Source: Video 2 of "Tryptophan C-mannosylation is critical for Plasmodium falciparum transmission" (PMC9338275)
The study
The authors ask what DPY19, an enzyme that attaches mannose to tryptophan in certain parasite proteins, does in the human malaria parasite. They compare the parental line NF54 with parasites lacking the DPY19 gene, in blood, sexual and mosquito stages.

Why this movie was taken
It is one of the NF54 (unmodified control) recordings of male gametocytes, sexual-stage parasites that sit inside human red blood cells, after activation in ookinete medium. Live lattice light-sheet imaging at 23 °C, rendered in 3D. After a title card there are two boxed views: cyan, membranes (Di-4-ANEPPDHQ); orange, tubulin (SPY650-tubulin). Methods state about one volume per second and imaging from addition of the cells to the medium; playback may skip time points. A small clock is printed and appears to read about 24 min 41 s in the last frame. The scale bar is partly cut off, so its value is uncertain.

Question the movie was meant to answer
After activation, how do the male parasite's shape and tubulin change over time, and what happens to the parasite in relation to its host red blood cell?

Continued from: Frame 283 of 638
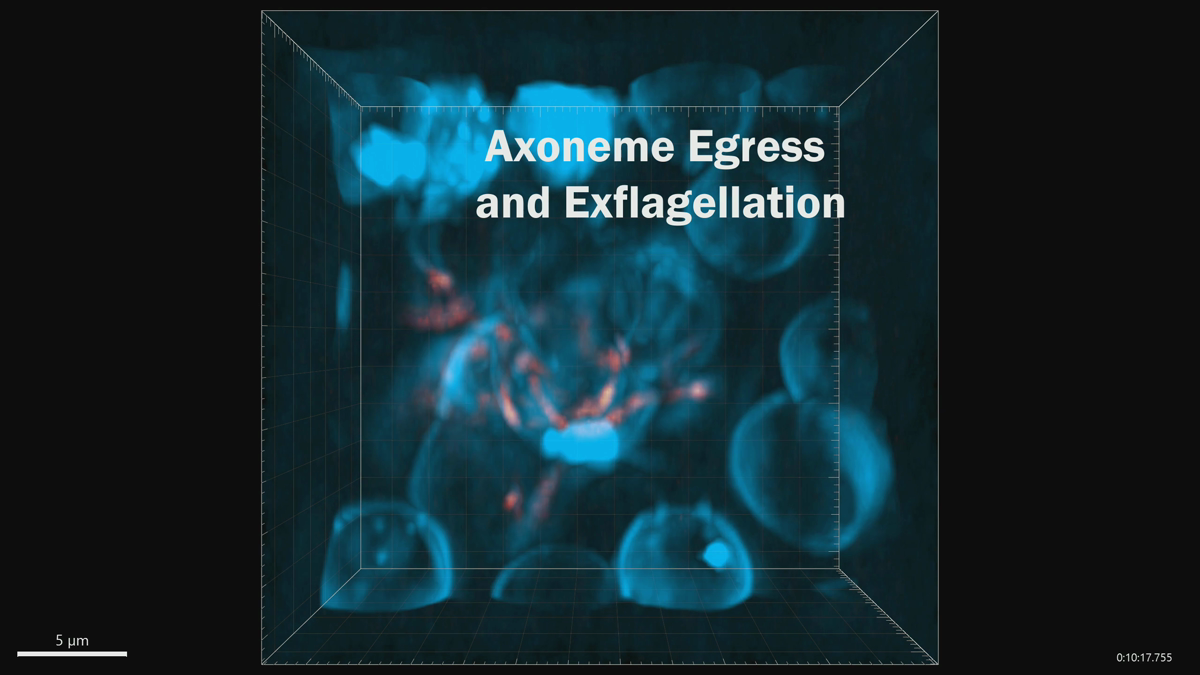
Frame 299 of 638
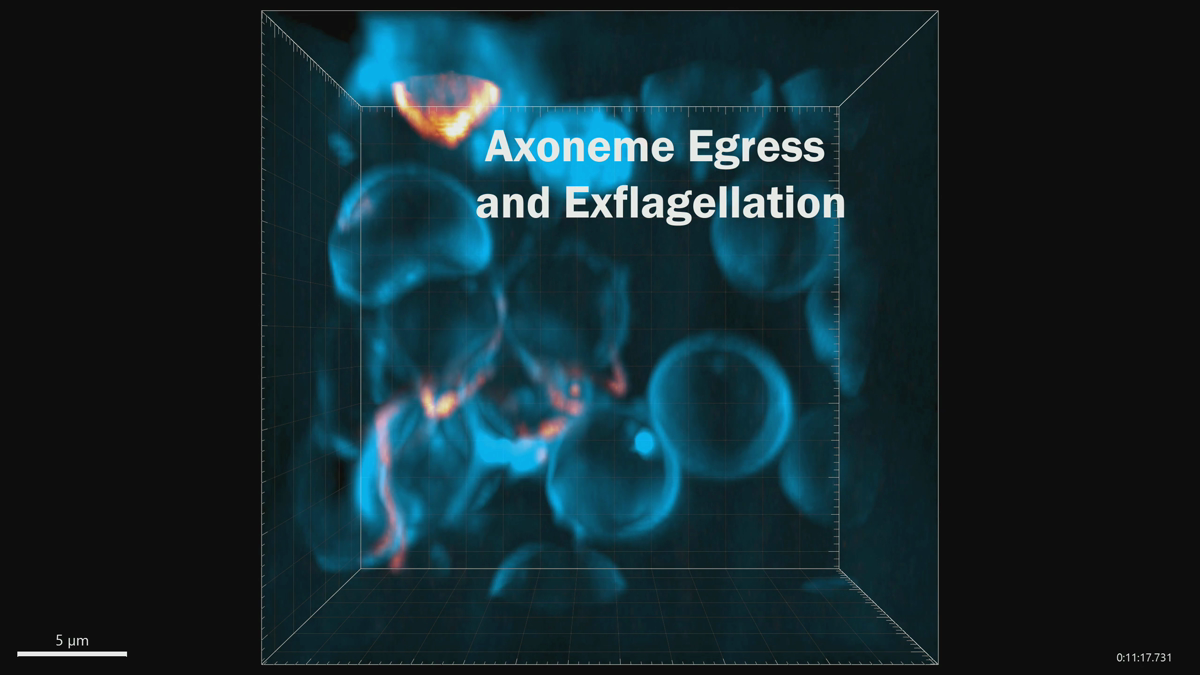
The exflagellating male is now trapped in a cluster of red cells, its flagella out but probably held by contact with them. At 10:29 two red cells blur as they move toward the parasite, and by 10:41 one, carrying a small bright spot, lies against the clump and tubulin strands run through the clefts between neighbouring cells. Pulling by attached flagella would explain this local shift, though drift could contribute.

The flagella then change less. A long strand draped over one red cell keeps roughly the same course from 10:41 to 10:54, then kinks where cells meet and shifts modestly by 11:17. Slower beating or adhesion would make the axonemes easier to resolve, so their sharper tubulin need not mean new polymerisation.

Curved tubulin also remains around a small round outline above the clump, about 4 µm across and clearly smaller than the neighbouring red cells, so some axonemes probably have not left the residual body. The draped strand could be a freed gamete, but its far end is hidden. A bright, compact gametocyte enters at the volume edge, too cropped to stage.

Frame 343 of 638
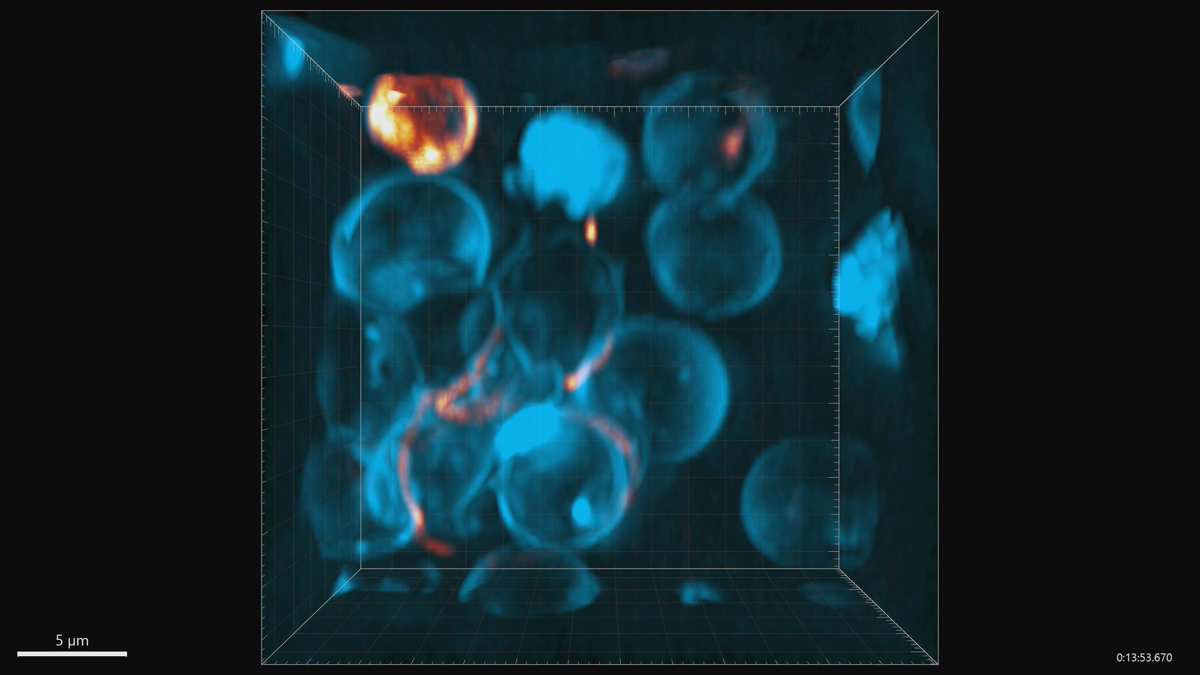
The male is probably shedding its first motile gametes, while other axonemes stay held among red cells. At 11:48 a strand beside the parasite body waves outward; at 12:35 a long, sinuous tubulin filament lies across a neighbouring red cell, apparently separate from the body. It has gone by 13:05, and short tubulin pieces then keep changing place among more distant red cells. A freed gamete swimming by dynein-driven bending fits best; its release was not seen, but no other exflagellating male is in view. On the opposite side another strand loops around a red cell at 13:11, kinks outward past the volume edge by 13:29 and is gone by 13:53, so a second gamete may also have left.

At 12:00 tubulin still curves around the small residual outline. By 12:35 much of that arc has opened into longer strands, so further axonemes have probably uncoiled. The strands that remain at 13:53 lie along red cells and shift little, suggesting adhesion or slowing beating. Whether host membrane was shed is still unclear.

The bright gametocyte at the volume edge keeps a closed tubulin shell and is still compact at 13:53.

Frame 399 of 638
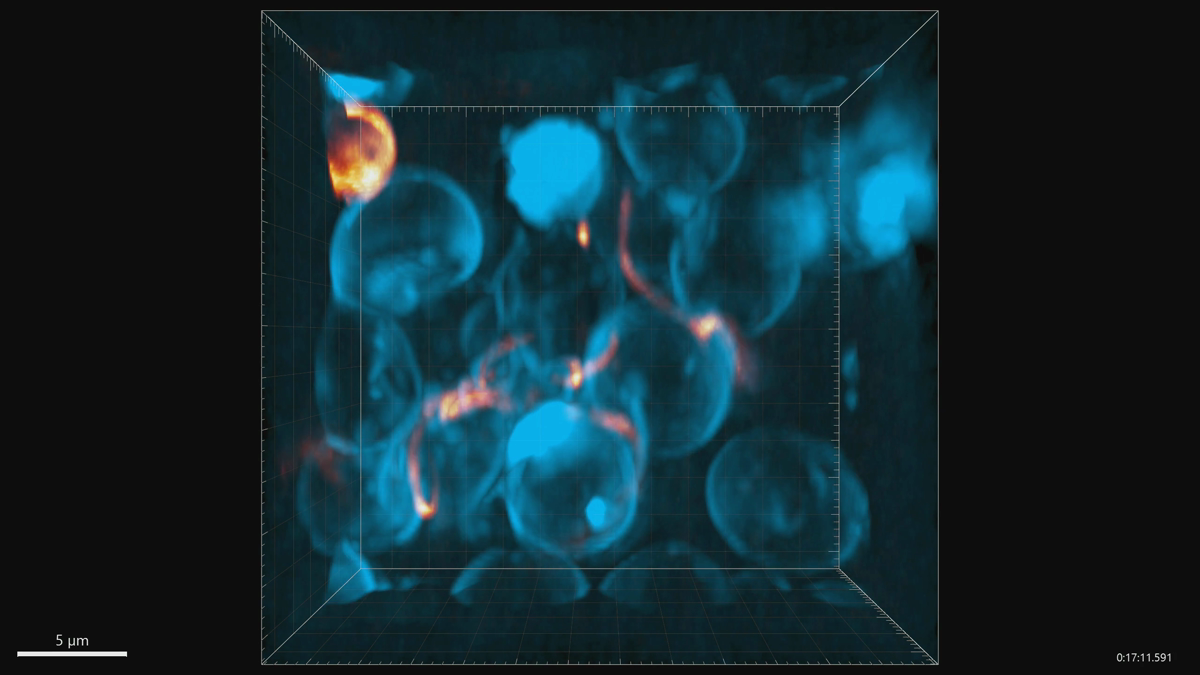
The male has largely stalled, its remaining axonemes held among red cells, while a motile flagellum, very probably a free gamete, works its way through the same cluster. From 14:05 to 17:11 the draped strands barely move, so adhesion, failing dynein-driven beating or both are likely. The long arc follows the margin of the red cell with the small bright spot, which came to rest against the clump earlier; its lower stretch dims toward 17:11, probably by slipping to another depth. That smooth outline is thus a neighbouring red cell and tells nothing about the male's own host.

The motile filament first moves among the more distant red cells, then comes back: it lies bent between cells by 15:59, when the nearby bright membrane-rich cell tilts and red cells shift, and stretches across another red cell by 17:11. It probably pushes or tugs them by beating. Its path suggests the gamete that left this male at about 12:35, although it passes out of clear view in between.

Two bright gametocytes were present by 14:29; neither changes shape or shows a flagellum.

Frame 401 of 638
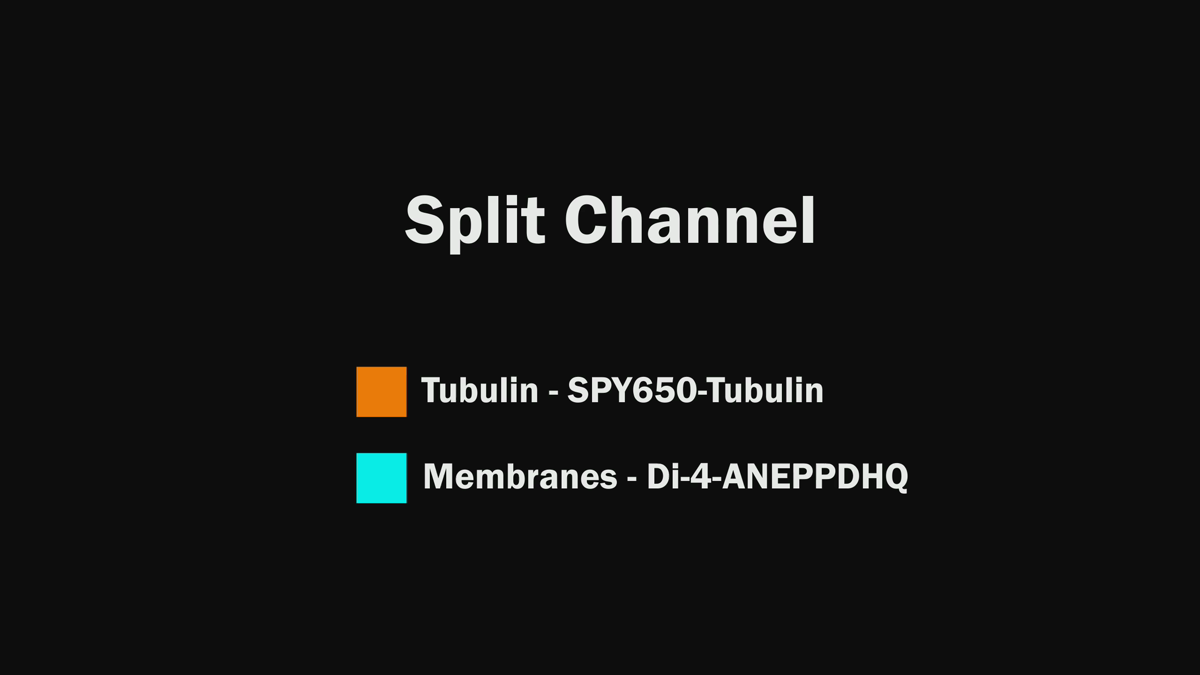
No cell is visible here, so the system is unchanged from 17:11: one exflagellated male with stalled axonemes held among red cells, one probable free gamete, and a bright, compact gametocyte without flagella.

The movie now turns to tubulin and membranes shown separately, which bears on what the merged view left open. Di-4-ANEPPDHQ alone could show when the host rim lost its continuity around the male, and how much of it stayed with the residual body. SPY650-tubulin alone could show whether axonemes still run back to that body or have detached as gametes, since each should be a continuous strand even where membranes overlap it. It could also separate strands that grow from cortical microtubules that were there from the start. If the coming views replay earlier times, they will be the same events rather than new exflagellation, so the clock must be checked.

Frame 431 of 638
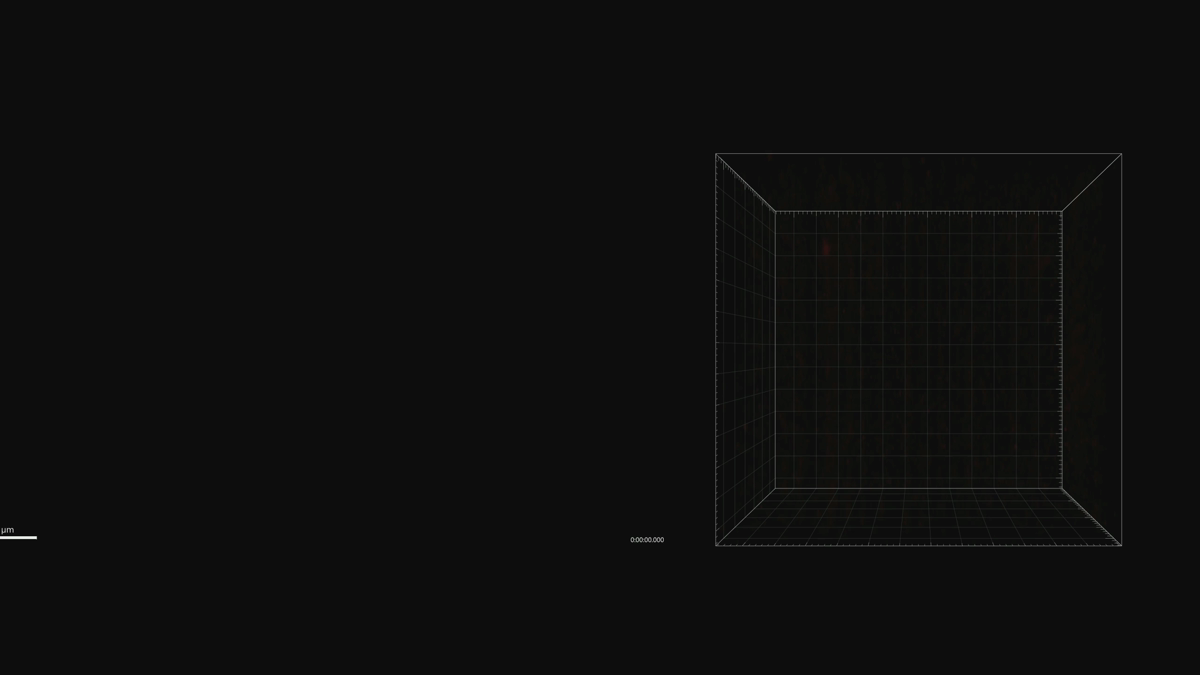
The parasites have not moved on from 17:11; the recording has restarted, with its clock back at zero, so what follows will be the same cells seen again, not a second round of exflagellation.

At this start no tubulin-rich gametocyte appears to be in the volume. The one view shown, probably SPY650-tubulin alone, holds only faint speckle and a single small spot, with no peripheral shell, coil or strand. That agrees with the first bright gametocyte drifting in later, by 1:42, and the weakly labelled male later still. The spot is too small to identify as an axoneme. The view is still very dim, so weak tubulin could be missed, as the male's was when it arrived, and no membranes are visible yet, so the host-cell question stays open.

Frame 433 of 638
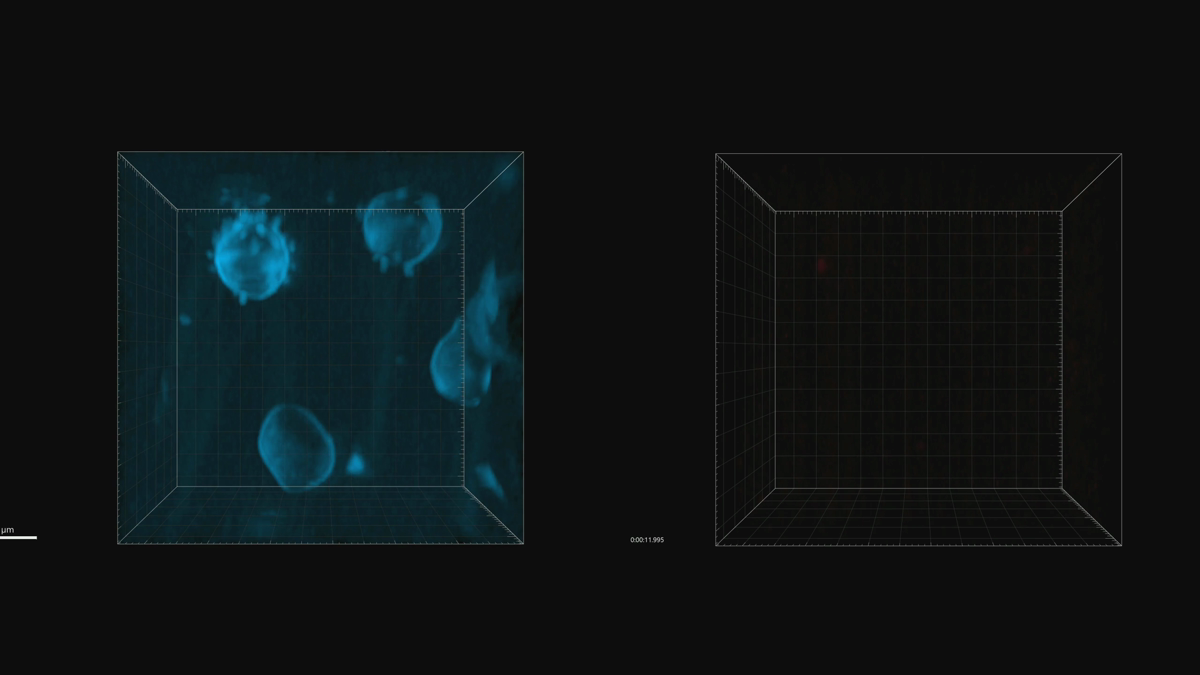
At about 12 s on the restarted clock, the system is still only red cells, with no recognisable gametocyte in the volume: the membrane-rich cells seen near the start of the merged view are back, and none has a tubulin shell, coil or strand. Separating the two signals supports reading the brightest spiky cell as a crenated, partly sphered red cell: Di-4-ANEPPDHQ shows a rounded surface with many short projections and no second closed outline inside. The smooth cell has a thin, unbroken rim and no inner membrane, so it is probably uninfected.

The lone tubulin spot falls close to the spiky cell's margin. It is too small for a coiled axoneme, and could be debris, trapped dye or bleed-through from the bright membrane. The second spiky cell's rim looks incomplete on one side, probably through folding or dim staining; without a parasite beside it, this is not evidence of egress.

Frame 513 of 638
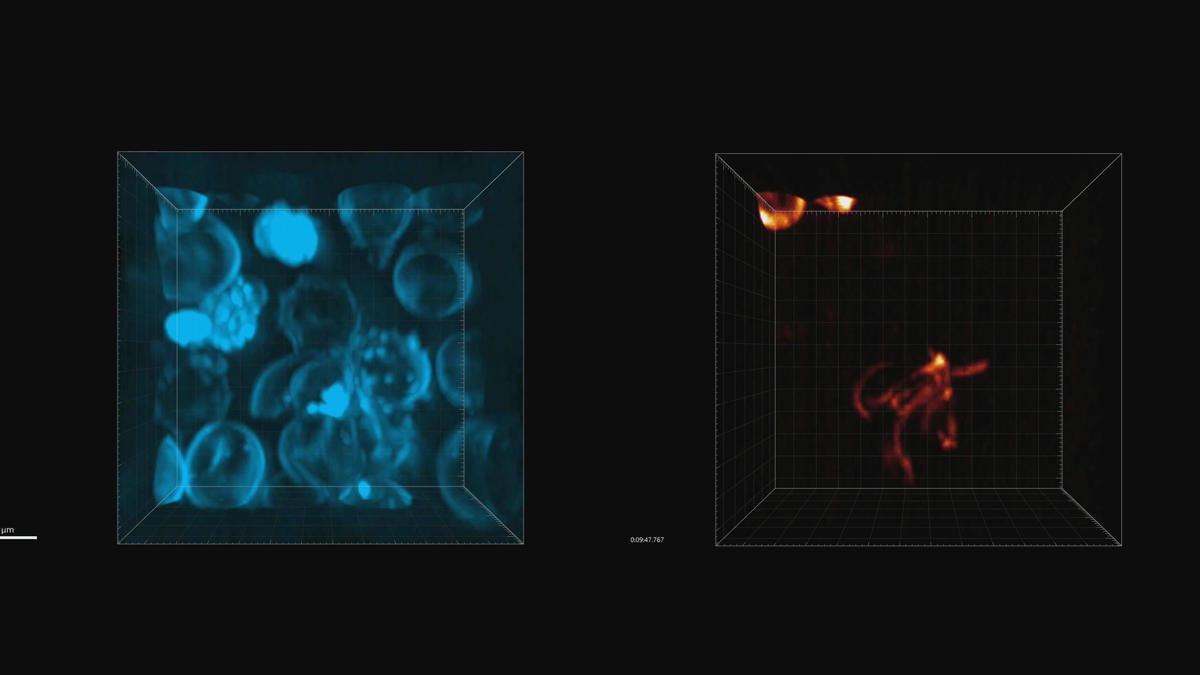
The same sequence is replayed to 9:48, and the separated signals make the order clearer: the male assembles axonemes inside an intact host rim, then slips partly out, and only afterwards sets its axonemes beating. From about 3:00 to 9:18 its tubulin rises more than tenfold, from a faint patch to a ring, then parallel strands. The bright gametocytes show no comparable rise, so axoneme growth explains it better than dye uptake.

Until 6:54 the tubulin ring lies within one smooth, complete membrane circle. From about 7:12 that circle is interrupted where the ring now overlaps it, and by 7:54 the membrane shows a cup holding the clump but no tubulin, with the parasite in a separate compartment alongside. This fits partial egress about two minutes before exflagellation, although the pore itself is not resolved.

By 9:48 several slender strands radiate from a knot near the clump. The clump has moved about a cell diameter while more distant red cells moved less, supporting local pulling by beating flagella. Crowded contours then hide the host membrane's fate.

The second gametocyte's closed tubulin shell closely fits one continuous membrane outline and never opens, as cortical microtubules would.

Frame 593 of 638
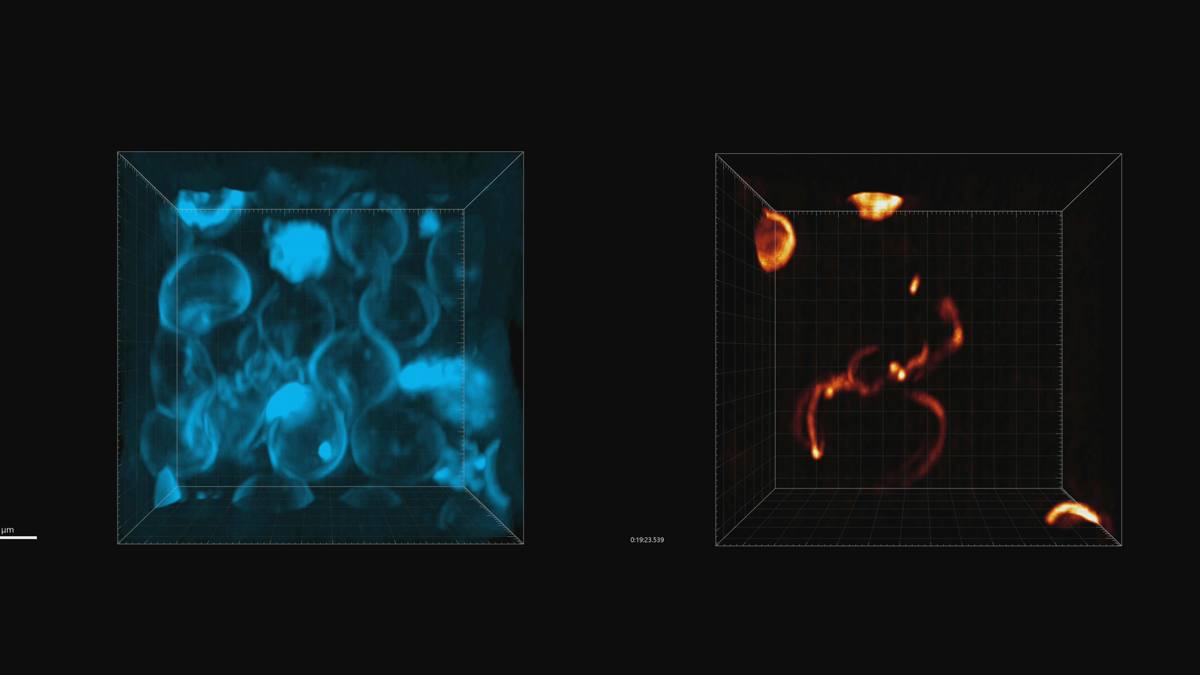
The exflagellated male stays stalled, its long axonemes caught among red cells while one flagellum still moves. The replay now passes 17:11 and reaches new time. After the coil opens, the held strands settle, from about 14:05, into arcs that barely shift, while a separate-looking filament swings across the upper red cells and then curves back beside them by 19:23. Active bending explains that, so dynein still has ATP, at least in this flagellum; adhesion, more than general energy loss, may be holding the others.

The smooth outline under the clump is a neighbouring red cell: its small bright spot starts well below the clump, and the cell moves against it before both settle. One tubulin arc follows that cell's margin, suggesting adhesion. Other strands cross folded membrane next to the clump, which could be collapsed host membrane left from the earlier partial egress or a crenated red cell, so how much of the host was shed remains open.

The bright gametocytes at the volume edges keep cortical tubulin and show no flagella.

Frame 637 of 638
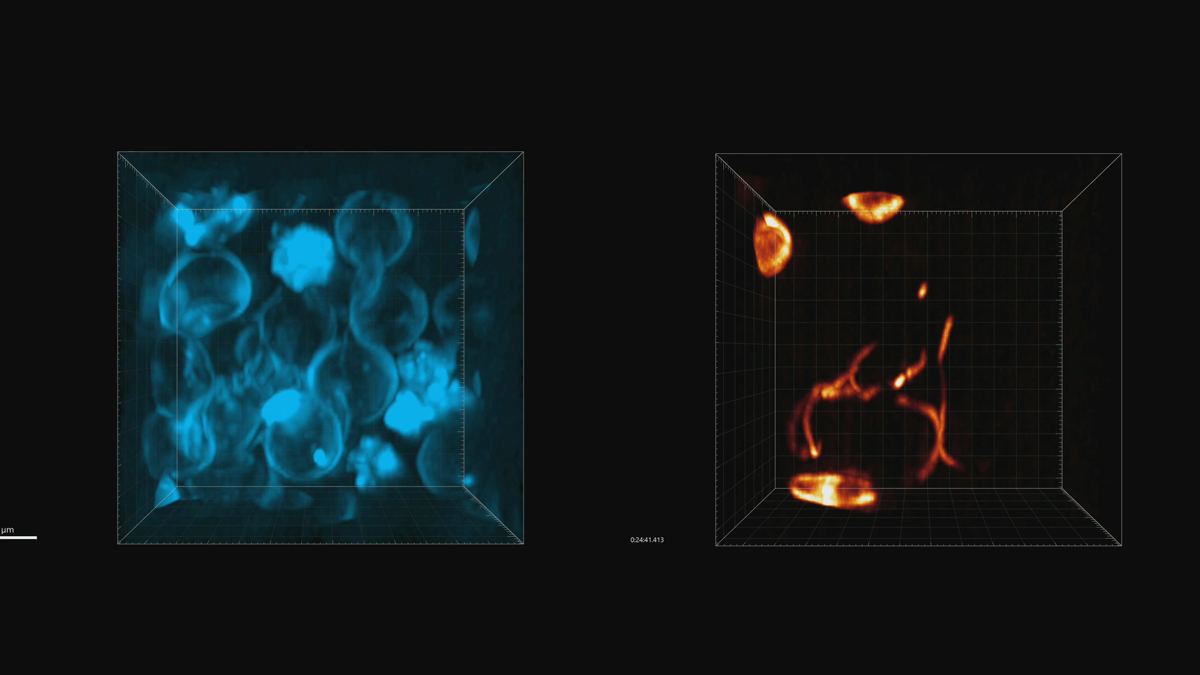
Exflagellation has almost run down: the male's axonemes are now nearly static and remain snagged among red cells. The last mobile filament settles beside the long tubulin arc within about the first minute after 19:23, then only straightens slowly, leaving a fork that is probably crossing axonemes rather than one that splits. The other strands hold their course to 24:41. Adhesion plus failing dynein-driven beating, perhaps from ATP depletion or light damage, would explain this; the sustained bending at 19:23 did not last. The tubulin persists, so the axonemes have stopped without visibly depolymerising.

The clump stays fixed beside its neighbouring red cell and the folded membrane, fitting a residual body caught with incompletely shed host membrane, though no continuous axoneme–body link is resolved.

A different gametocyte drifts in below: at about 21:35 it is still elongated, roughly 8 µm long and under 3 µm wide, with tubulin in parallel lengthwise stripes. That is the subpellicular corset of a gametocyte that has not rounded up, more than 20 minutes into recording. The rounded gametocytes at the edges remain without flagella and are probably females or non-responders.

